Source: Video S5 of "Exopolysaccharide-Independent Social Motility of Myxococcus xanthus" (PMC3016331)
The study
The authors film M. xanthus, a rod-shaped soil bacterium, on different surfaces under viscous medium (1% methylcellulose in MOPS buffer). They ask what type IV pili, exopolysaccharide (EPS) and the surface each contribute to social (S) motility.

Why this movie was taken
It shows strain MXH2265 (ΔaglZ), which lacks the other motility system (A motility) but has pili and makes EPS. The polystyrene was pre-coated with SuperBlock, a blocking buffer, and the cells were incubated on it at 32°C for 6 h; other recordings were made at 1 h. Single panel, grey-scale transmitted-light view, 60× objective, no fluorescent marker; cells appear dark. Images were taken 10 s apart; replay is about 50× real time. The file holds about 73 distinct frames, so roughly 12 min if none are missing. No clock or scale bar is visible in the frames supplied.

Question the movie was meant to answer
After 6 h on the blocked surface, do isolated cells move, and if so how many and in what way?

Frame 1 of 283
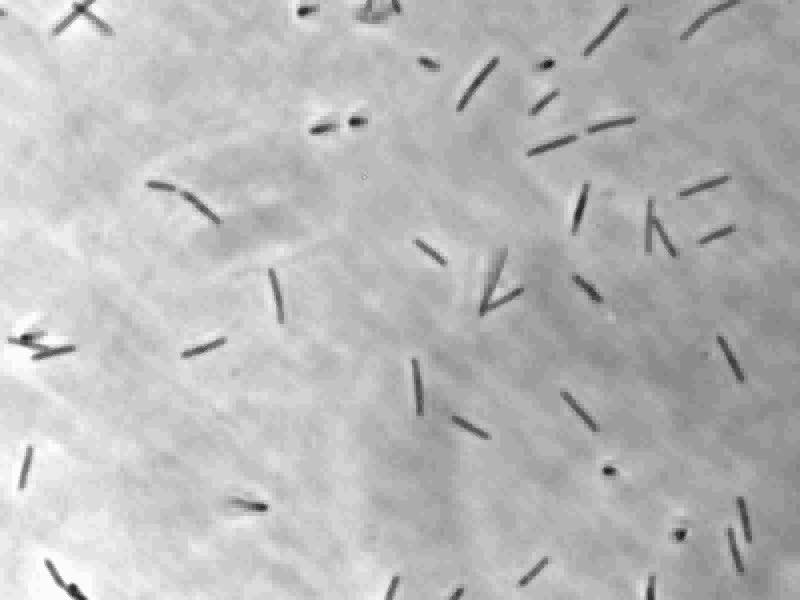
These are *Myxococcus xanthus* cells, flexible rods that crawl by two motility systems. Deleting *aglZ* disables A motility, so active travel here should depend on S motility. In that system, type IV pili extend from one cell pole, attach, and retract through the PilT motor, pulling the cell forward along its long axis. From other work, EPS on neighbouring cells or deposited on the substrate anchors pili and triggers retraction, which is why S motility usually favours groups. Methylcellulose, however, lets isolated cells move on some surfaces. The experiment asks whether single cells can do so on blocked polystyrene. Blocking protein may deny pili or cells a foothold, while six hours might let secreted EPS recondition the surface; both are hypotheses at this point.

The population is sparse: about forty cells, mostly single rods lying flat and pointing in many directions, with no rafts that could supply shared EPS. A few touch in V- or X-shaped contacts, and some lie end to end, possibly recent sisters. Several appear as compact dark spots or have one dark end and a fainter tail, probably cells tilted or standing on one pole, so adhesion is not uniformly flat. One frame cannot show which cells are moving or which pole leads.

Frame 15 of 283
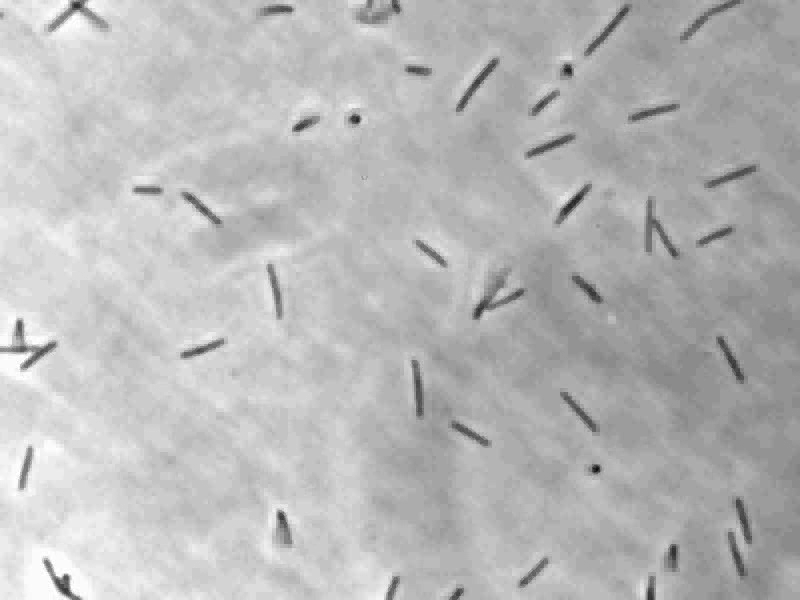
Some isolated cells can move: in this interval of about 40 s, one rod of the end-to-end pair glides most of a cell length along its axis, leaving its partner behind. A second single rod starts slightly later and advances about half a length. Neither reverses. Close neighbours stay put, so flow is an unlikely cause. With AglZ missing, the likeliest motor is pilus retraction at the leading pole, here without contact with another cell, though pili and their anchor are invisible.

Others remain held by one pole. One tilted cell sweeps its out-of-focus free end most of the way around its darker pole, which shifts only slightly; several alternate between upright spots and short tilted profiles, some creeping sideways. Pili pulling in changing directions could do this, as could passive wobble on a tether. Most flat rods barely move, so adhesion alone does not produce travel. They may lack productive pilus attachment or be stuck along their length.

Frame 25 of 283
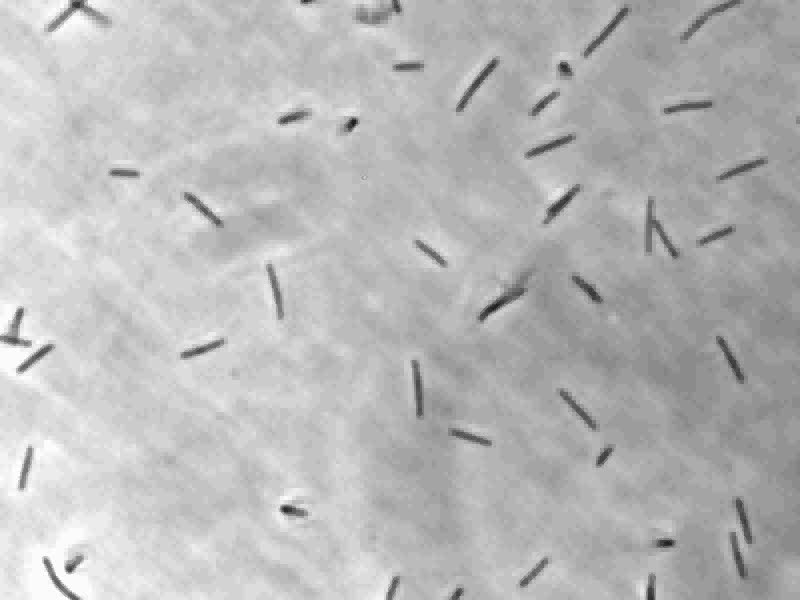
Several single cells are still moving, mostly with no neighbour in contact, so pilus retraction anchored on the coated surface remains the best explanation. Over about 20 s, one flat rod advances at a fairly steady pace for more than half of its length, roughly along its axis, and turns slightly. A shorter rod travels about a body length with a sideways component, faster at first, and another leaves the field. Others creep a fraction of a length in different directions, which argues against bulk flow.

The pole-held cells are livelier but travel less. Two swing their free ends through roughly a right angle about a darker pole. Another tips from upright to nearly flat, then almost upright again. In other work, tethered *M. xanthus* cells in methylcellulose are taken as direct evidence of pilus retraction (PMC4731782), which probably acts here, though some passive wobble is possible. In the V-shaped pair, the blurred cell folds toward its flat partner. Many flat rods stay put.

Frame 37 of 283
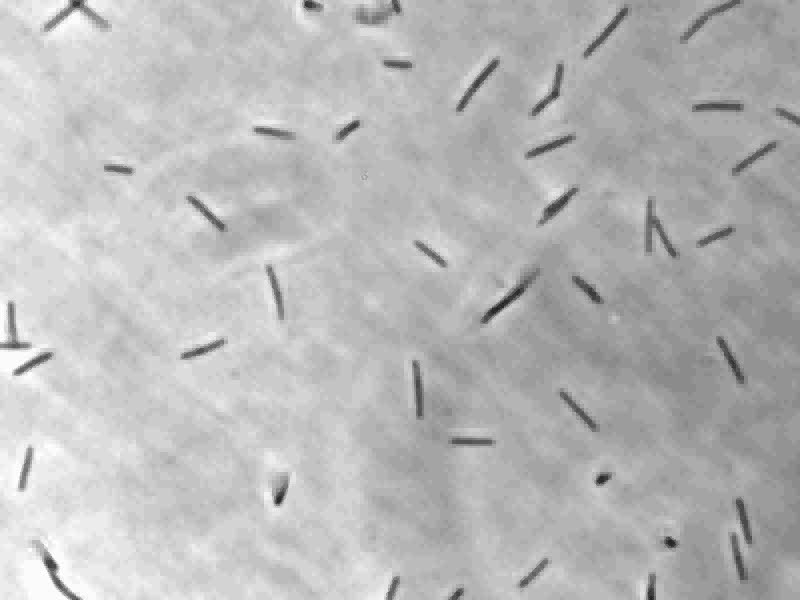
Flat, isolated rods keep gliding in different directions, with no sign of reversal over about 20 s. One covers about half a body length along its axis, faster in the second part. Its neighbour advances a shorter way while turning, and two shorter rods creep in the opposite direction. This uneven, cell-by-cell pace fits intermittent pilus retraction better than drift, though the pili are invisible.

Posture and travel look connected in one cell: a tilted rod lies down to nearly full length while moving about half a length. Its pilus-bearing pole may be gaining purchase as the body lies flat. Other cells rise onto one pole instead, one of them while shifting position, so attachment remains reversible.

The pole-held cells still pivot, one by about a right angle. Another upright cell tips down until it meets a short rod's end, and a tilted cell shifts onto a curved rod's end. These contacts may be chance or pilus capture on neighbour EPS. Many flat rods remain stationary.

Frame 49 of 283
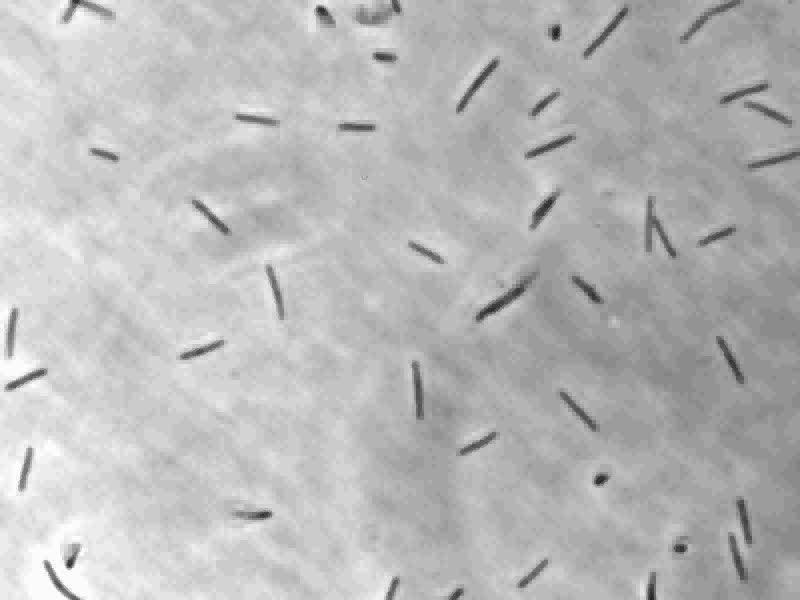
The contacts between cells are turning out to be brief, while single-cell travel continues. Both contacts noted earlier break within about half a minute: the cell that tipped onto the short rod's end swings away and stands on one pole, and the tilted cell on the curved rod's end pivots off it. Neither contact leads to paired travel. Any capture of neighbour EPS was therefore weak or short-lived, or the contacts were chance.

Among flat rods, two neighbours shift one way while a third, newly come into the field from its edge, glides in the opposite direction and meets the end of one of them. The cells are therefore moving on their own, probably by pilus retraction against the coated surface. Another slides out from its T-shaped contact along its axis and leaves the field, and several more advance about half a length. One rod mostly turns on the spot, perhaps from off-axis pulling.

A pole-held cell swings through about a right angle and leans flatter while its darker pole shifts only slightly. A short tilted rod also lies down to full length. Many flat rods remain stationary.

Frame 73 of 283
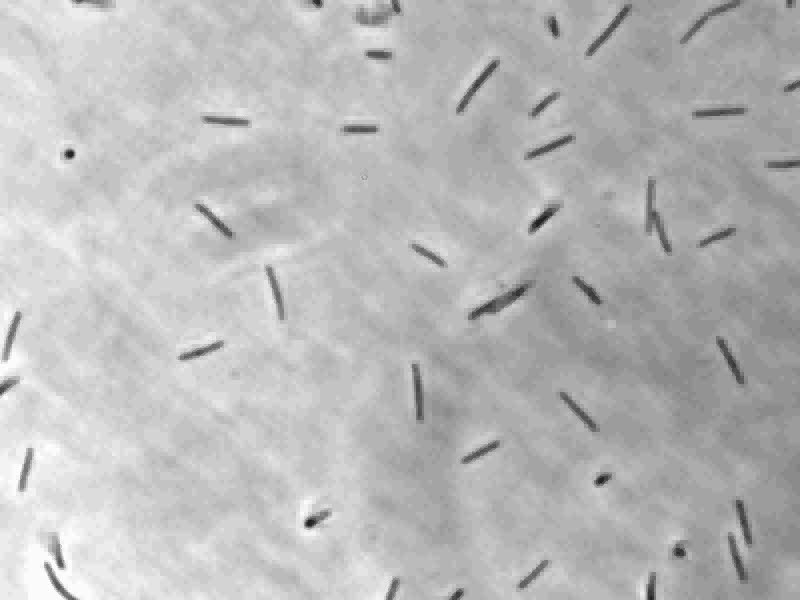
Pole-held cells turn out to be able to travel, not just pivot. The tilted cell that had been swinging in place creeps with its darker pole leading, rises upright, then leans onto another side, its pole ending roughly two-thirds of a body length away within about 50 s. A short flat rod likewise stands up while shifting about its own length. A flat body is therefore not required. Earlier work on *M. xanthus* in methylcellulose described tethered, upright cells as showing no lateral movement (PMC4731782); in *Pseudomonas*, upright cells "walk" with type IV pili, and something similar is probable here, though drifting on a loosened tether remains possible.

Flat rods still glide. At one V-shaped contact, two rods slide past each other in opposite directions and separate, which flow cannot explain. A neighbouring rod, which had been gliding toward the field edge, stops there with one end still in view. One partner of another V advances a fraction of a length along the other. A lone rod turns first, then covers more than half a length, consistent with changing pilus anchors. Another cell near the field edge tips up and stalls after its early advance. Many flat rods remain fixed.

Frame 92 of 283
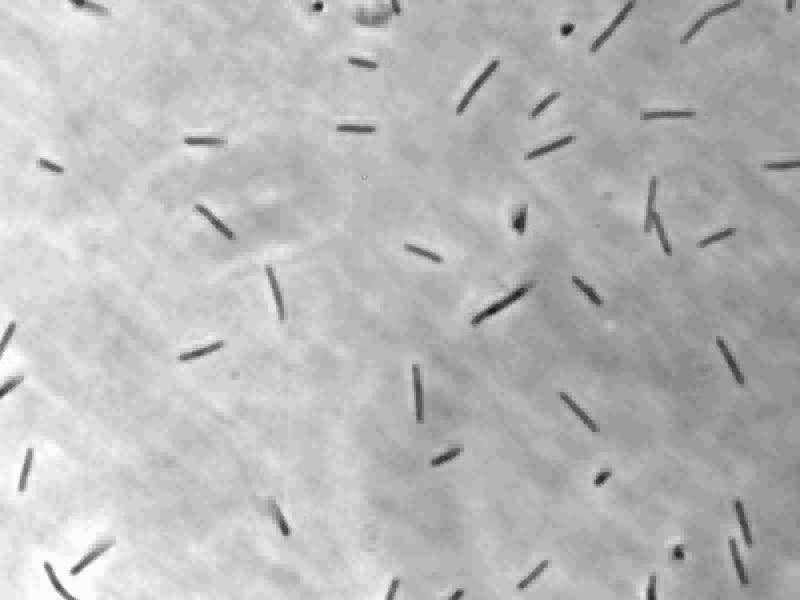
Single-cell travel carries on without help from neighbours. Over about 40 s, one isolated flat rod, the same cell that slid past another in the opposite direction, glides roughly a body length along its axis without reversing, while close neighbours stay fixed. By contrast, the pair with the blurred partner closes into one dark, straight profile and barely moves. The two cells probably now lie alongside or over each other, but contact gives them no visible boost.

Other cells change posture as they travel. One short rod covers about a body length, turns midway, then looks shorter and darker, probably because one end lifts. A pole-held cell swings through about a right angle while its darker pole creeps half a length. Beside the curved rod, a tilted cell stands up, then quickly leans out the other way to nearly full length. Successive pilus retractions in different directions would explain such reorientation, with one pole perhaps staying attached, though passive pivoting may contribute. Elsewhere an upright cell tips down and another rises, so attachment continues to change in both directions.

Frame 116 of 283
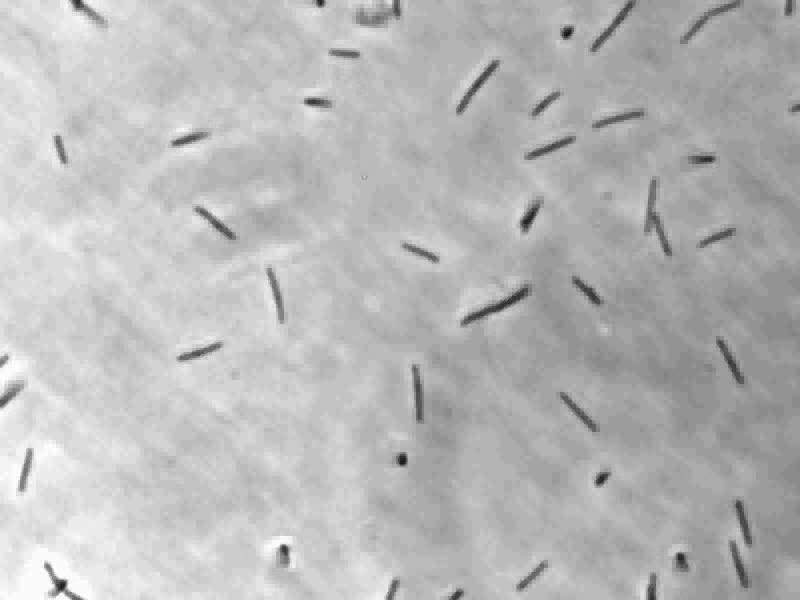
One cell reverses. The rod that had glided out to the field edge and waited there with one end in view now glides back in along its axis, its former rear end leading. Its pili are probably now pulling from the opposite pole, since *M. xanthus* pili work at the leading one. It then rises onto a pole, keeps creeping the same way and tips down again, all within about 50 s.

That sequence also shows single cells switching from flat to standing without stopping, so both postures seem to belong to one way of moving. The short rod below the stationary upright-pointing one likewise travels about a body length and ends up standing. A third turns and foreshortens as it advances. Retracting polar pili could drive both postures if the rest of the body adheres only loosely. Another rod stays flat for nearly a body length, then turns slightly. Most movers head the same broad way this time, so weak drift may contribute, but stationary upright and flat neighbours and unequal paces still favour active pulling.

The tilted cell swings back onto the curved rod and stays for about half a minute, so their contact is recurrent rather than only brief; chance or EPS capture could explain it. Elsewhere a pole-held cell swings, then stands almost in place.

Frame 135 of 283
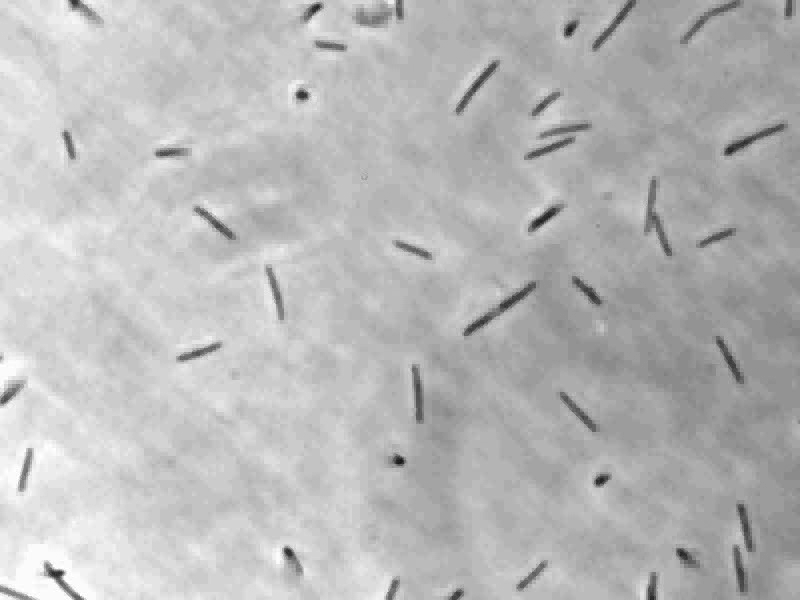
Single cells keep travelling, and two of them now run up to others. Over about 40 s, one flat rod glides roughly a body length along its axis and ends almost alongside a stationary neighbour. Its pace dips and recovers but is no faster near the neighbour than before, so any pili catching the neighbour's EPS add no visible pull. The neighbour does not respond.

Another flat rod glides into the field toward a pole-held cell, which meanwhile stands up, leans the other way and rises again. They finish as one long profile with a dark leading end, probably the two cells overlapping.

Such repeated posture changes fit successive pulls by pili, though passive swinging remains possible. Elsewhere a tilted cell stands while creeping, and a bent, probably two-cell profile straightens with little travel. Most movers again head the same broad way, but a short rod creeps oppositely and many flat rods stay fixed, so drift alone remains unlikely.

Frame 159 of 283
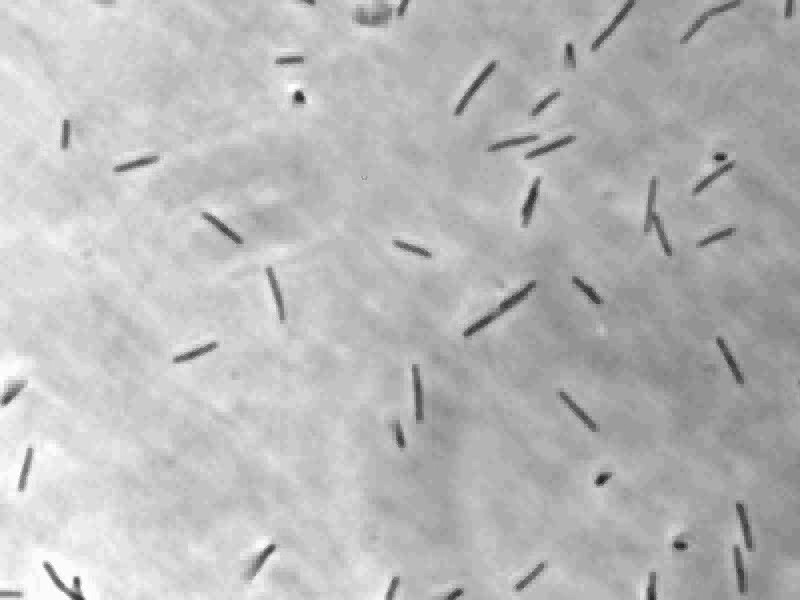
Contact is not holding the moving cells back. Over about a minute, the flat rod that had come alongside a stationary neighbour keeps a fairly steady pace and slides on for nearly a body length, leaving that neighbour in place. The overlapping pair also comes apart: the flat rod glides past and clear, supporting the two-cell reading, while its pole-held partner leans one way, then the other, and ends upright close by. Any pilus capture of neighbour EPS was too weak or brief to couple these cells.

Two isolated rods each travel about a body length in the same broad direction, but another creeps oppositely along its own axis and many stay fixed. That again favours each cell pulling itself, probably with pili, over drift alone.

Pole-held cells still combine swinging and travel. One leans out, nearly rises, then tilts again while shifting up beside a stationary rod; another swings widely and lies flatter. A thick, dark profile, probably overlapping cells, turns with little travel.

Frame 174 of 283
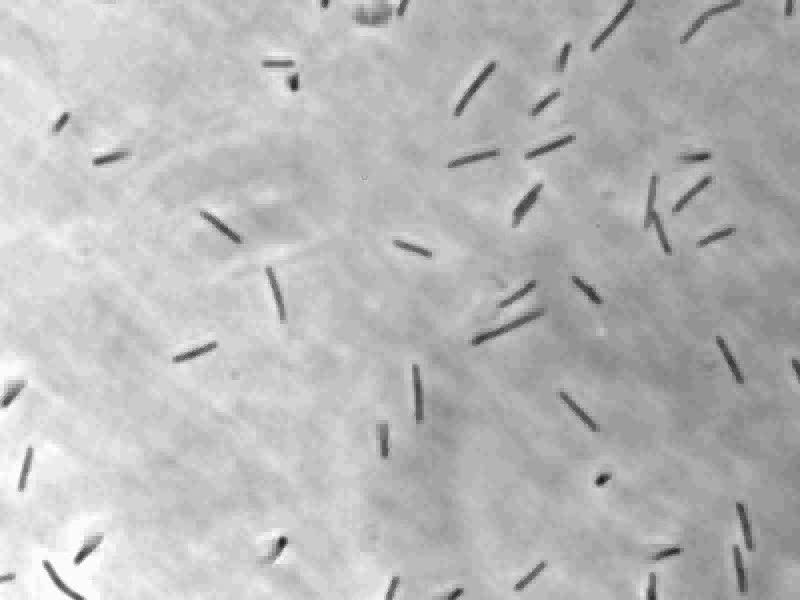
A pair that had stayed together now separates, so even prolonged overlap is reversible. The long, straight profile holds for about 20 s, then splits within about 10 s. The longer rod, about one and a half times the usual cell length and so perhaps near division or two aligned cells, pivots and shifts aside while the shorter stays put, confirming that at least two cells were present. A pull by the longer rod's polar pili may have broken the contact, though loosened adhesion would look similar.

Single-cell travel continues without reversal. One flat rod glides about two-thirds of a body length away from its stationary neighbour. The flat rod that slid past the pole-held cell keeps going for about half a length at an unbroken pace, so the encounter neither held it nor set it moving. The pole-held cell leans out alongside it. Most movers share a broad direction, so drift may contribute, while many flat rods remain fixed.

The tilted cell swings off the curved rod again and creeps away. Elsewhere one upright cell lies down, while a short cell stands, then tilts again as it creeps.

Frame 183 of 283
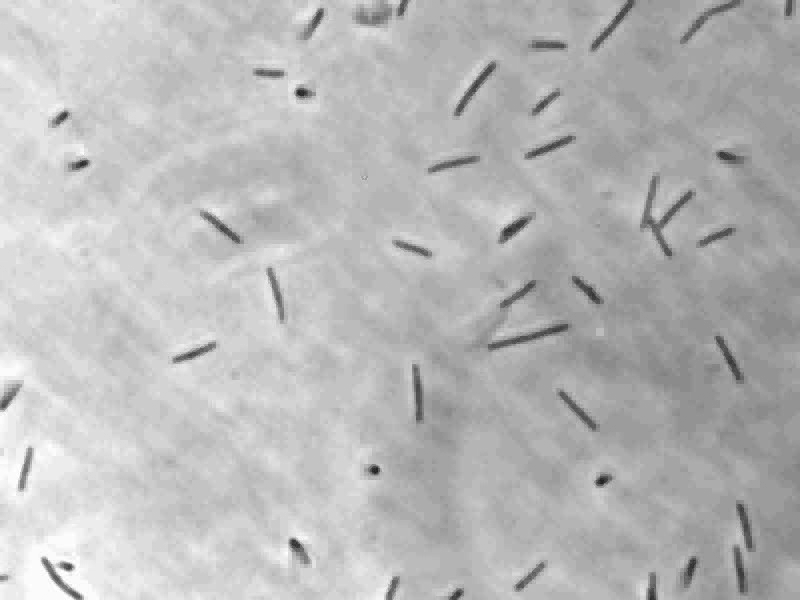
The pole-held cells are the most active now, and they change direction quickly without losing their attachment. In under half a minute, two swing their free ends through about half a turn, leaning one way, foreshortening, then leaning the other, while their darker poles shift only slightly. A third swings through about a right angle and lies down to fuller length. Pili pulling in successive directions would do this, though passive pivoting is hard to exclude.

Posture and travel stay linked: one short rod creeps about a body length and finishes upright, and another cell enters the field upright, then leans out. The tilted cell swings back to the curved rod, so that contact recurs yet again.

One flat rod glides about half a length until its end meets the V-shaped pair, which barely responds. It was already moving beforehand, so the contact did not start it. The longer rod of the separated pair keeps shifting away, partly sideways, against the broad direction of other movers, which again weakens drift as the sole cause. Between it and the shorter rod a faint, defocused profile about a cell long now appears, possibly a third cell lifted off the surface.

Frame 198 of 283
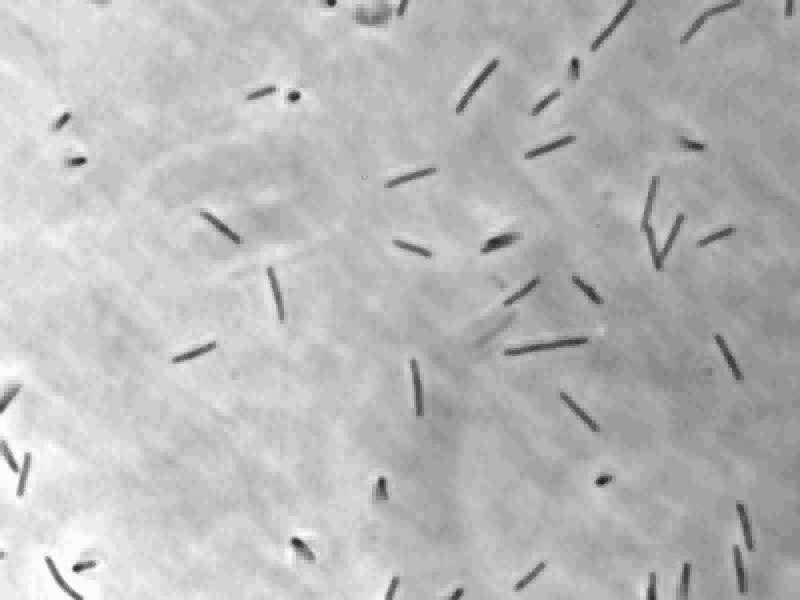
Contact now visibly changes how neighbours lie. Over about 30 s, the arriving rod slides its touching end along one partner of the V to its far tip, while that partner pivots by roughly 15–20° about the V's junction. The other partner holds its position. The rod's own pilus-driven advance probably pushes or drags the partner, though pili gripping neighbour EPS could also do it. No group travel follows.

Isolated cells still move unaided: one flat rod glides most of a body length along its axis without reversing, somewhat slower toward the end. A short flat rod moves nearly as far the opposite way, rises onto a pole and stops. A pole-held cell stands up, then leans out again about two-thirds of a body length away, as expected of pilus-driven walking. The cell beside the curved rod swings across it and out the other side. Many flat rods stay fixed.

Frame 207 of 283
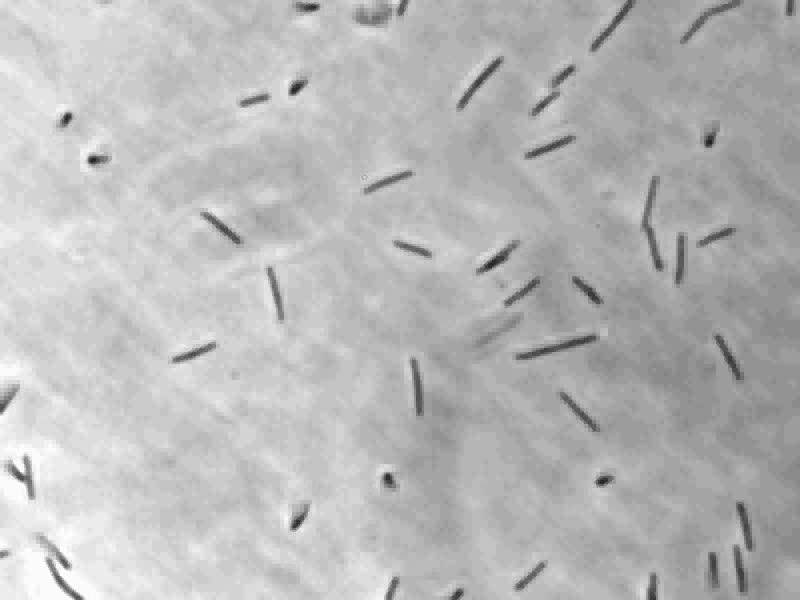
The contact with the V-shaped pair proves temporary: the visiting rod keeps touching its partner's tip, then lets go within about the last 10 s, sliding on by roughly a third of a length and turning to lie nearly parallel. The partner shows little further pivoting and does not follow. A pull by the visitor's pili probably exceeded its grip on the partner, though weakened adhesion would look similar.

Among isolated cells, one flat rod glides about half a length along its axis, while another shifts sideways toward a neighbour in roughly the opposite direction, so a single drift cannot account for both.

Pole-held cells again change posture quickly. One swings about half a turn around its darker pole, which creeps only slightly. A second leans out on a new side as it moves about half a length. A third lies down end to end with a stationary rod, which does not respond. The cell at the curved rod swings back and flattens to full length. Successive pilus retractions would explain this, with passive pivoting still possible.

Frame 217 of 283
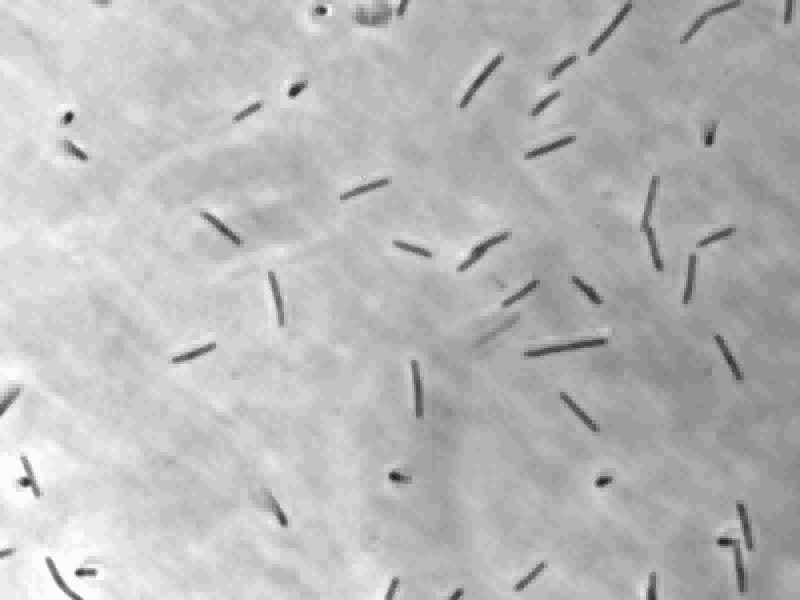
Cells in contact keep moving as individuals. Over about 20 s, an overlapping pair slides out of register along its shared axis, lengthening from one compact profile to two staggered cells with a dark overlap in the middle. Pilus pulling by one or both partners would explain this shear, though neither pole can be assigned as leading. The rod that let go of the V continues away for about half a length while turning, and its trailing end now lies near a short rod that does not respond.

An isolated flat rod glides nearly half a length at a steady pace, while a long rod shifts slightly the opposite way, again not simple drift.

Several cells change posture within 10–20 s. One stands up, then leans out the other way; another swings across the curved rod and out the far side. A short flat rod pivots against its neighbours and foreshortens, probably lifting an end. Successive pilus retractions fit this, with passive pivoting possible. Most flat rods stay fixed.

